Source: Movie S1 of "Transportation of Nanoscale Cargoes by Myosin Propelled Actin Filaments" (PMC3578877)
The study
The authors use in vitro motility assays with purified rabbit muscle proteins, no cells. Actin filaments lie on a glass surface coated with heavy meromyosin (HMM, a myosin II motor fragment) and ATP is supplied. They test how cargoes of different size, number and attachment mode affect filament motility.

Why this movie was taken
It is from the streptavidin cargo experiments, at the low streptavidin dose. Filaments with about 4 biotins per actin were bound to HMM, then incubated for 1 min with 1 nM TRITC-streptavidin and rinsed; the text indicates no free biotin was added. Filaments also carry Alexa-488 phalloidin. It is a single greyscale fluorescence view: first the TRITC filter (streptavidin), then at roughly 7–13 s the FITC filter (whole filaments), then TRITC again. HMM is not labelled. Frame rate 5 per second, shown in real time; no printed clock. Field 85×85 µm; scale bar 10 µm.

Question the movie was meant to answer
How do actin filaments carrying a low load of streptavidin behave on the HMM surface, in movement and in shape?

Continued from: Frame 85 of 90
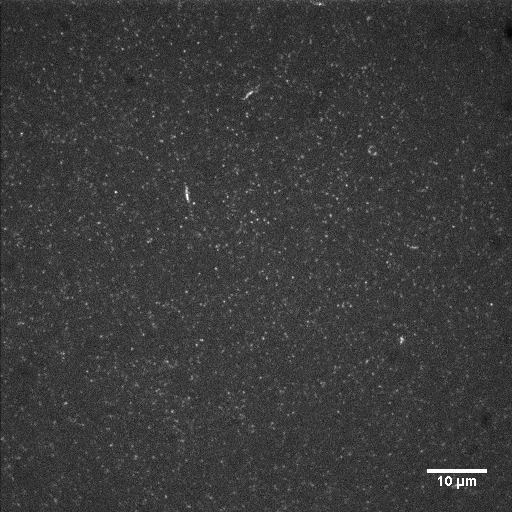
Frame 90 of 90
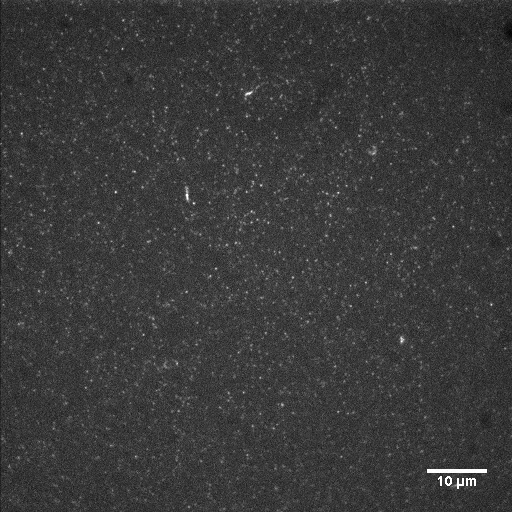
HMM frees the lower-left loop and drives it round again. The bright spot, stalled for about 2.6 s, moves down the left side, along the bottom and up the right, anticlockwise as before, covering about 3 µm in 1 s. The loop re-forms about 0.7 µm from its earlier place, so whatever checked the filament was a reversible hold. Non-cycling heads that eventually let go would fit better than a permanent streptavidin bond to the surface. The ring near the fragments still turns clockwise in place.

HMM also keeps sliding the filament at the upper border, about 2.5–3 µm at roughly 3 µm/s, before it leaves across the border.

The rod's streptavidin-rich section flattens slightly without leaving its place, and its faint right arm curves away from it, so it still bends about a local hold. The bent and three-pointed pieces have not travelled in 18 s.

Light streptavidin loading thus permits sliding and circling, while many pieces are arrested or bent. Streptavidin bridging probably contributes, but without an unloaded control here, faulty heads remain an alternative.

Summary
HMM heads on the glass use ATP to push polar actin filaments, while streptavidin rides on them or can bridge their biotins. A sparsely loaded filament 5–6 µm long first slid at 4–5 µm/s. From about 3.4 to 5 s it curled into the lower-left ring, and its label then circled anticlockwise, about once per 1.5 s. A second, smaller ring near the fragments circled clockwise, once per 1.3–1.6 s, from near the start to the end. In the first 2 s, filaments at the upper and right edges slid at 2–4 µm/s, while a densely labelled rod moved almost 3 µm and then halted. Two other bright pieces stayed fixed throughout.

At 7.2 s, FITC showed that actin was sparse, as a kinked rod, bent and three-pointed pieces, short fragments, a compact piece and the two closed rings. The compact piece and the rod's free arm bent back and forth about every 4 s against local holds. Back in TRITC, the lower-left ring's bright spot stalled for about 2.6 s, then circled again, and from about 16.2 s another filament slid along the upper border. Working heads and ATP therefore remained.

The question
The movie answers partly. A low load is compatible with sliding at several µm/s (frames 1–18 and 82–90) and with circling (frames 26–36 and 70–90). Most straight actin, however, is stalled or beating in place (frames 37–67). Shape is affected too: filaments kink, and one goes from straight to a closed loop (frames 18–28). Cargo collects where actin is thickest (compare frames 67 and 70), and held pieces such as the rod carry two to three times more actin label per micrometre than the lower-left ring. Both fit streptavidin bridging into small bundles. The cause is not settled, because nonfunctional heads also obstruct sliding in this assay [PMC6494787] and no unloaded control is shown. Whether sliding is slowed is also open: HMM has carried antibody cargo at about 10 µm/s in other work [PMC3413815]. In the authors' higher-dose movie with free biotin, many filaments slide long distances while others stay fixed, so a high load alone does not stop sliding. Few filaments are present here, so this is an illustration rather than a count.

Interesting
1. The lower-left ring is the fast filament, curled during the movie. Its front turned sharply, its rear followed in, and the ring's circumference of about 5 µm nearly matches its length. A caught leading tip or a streptavidin clasp could start the curl. Confidence is high for the event and low for the cause; continuous two-colour imaging, with and without free biotin, would test it.

2. The rings are traps, not arrested actin. They turn in opposite directions at roughly 2–3 µm/s, more slowly than the straight filament slid. The lower-left one deformed, stalled and restarted, which suggests a reversible hold. Confidence is high for circling and moderate for the stall. Sparse permanent actin marks and removal of inactive heads would test what checks them.

3. The compact piece and the rod both repeat their shapes in about 4 s, each about a fixed end, which suggests motor-driven beating of pinned actin. Confidence is moderate, because FITC covers only about one and a half cycles. Longer FITC recording and lower ATP would test whether the period depends on motor speed.

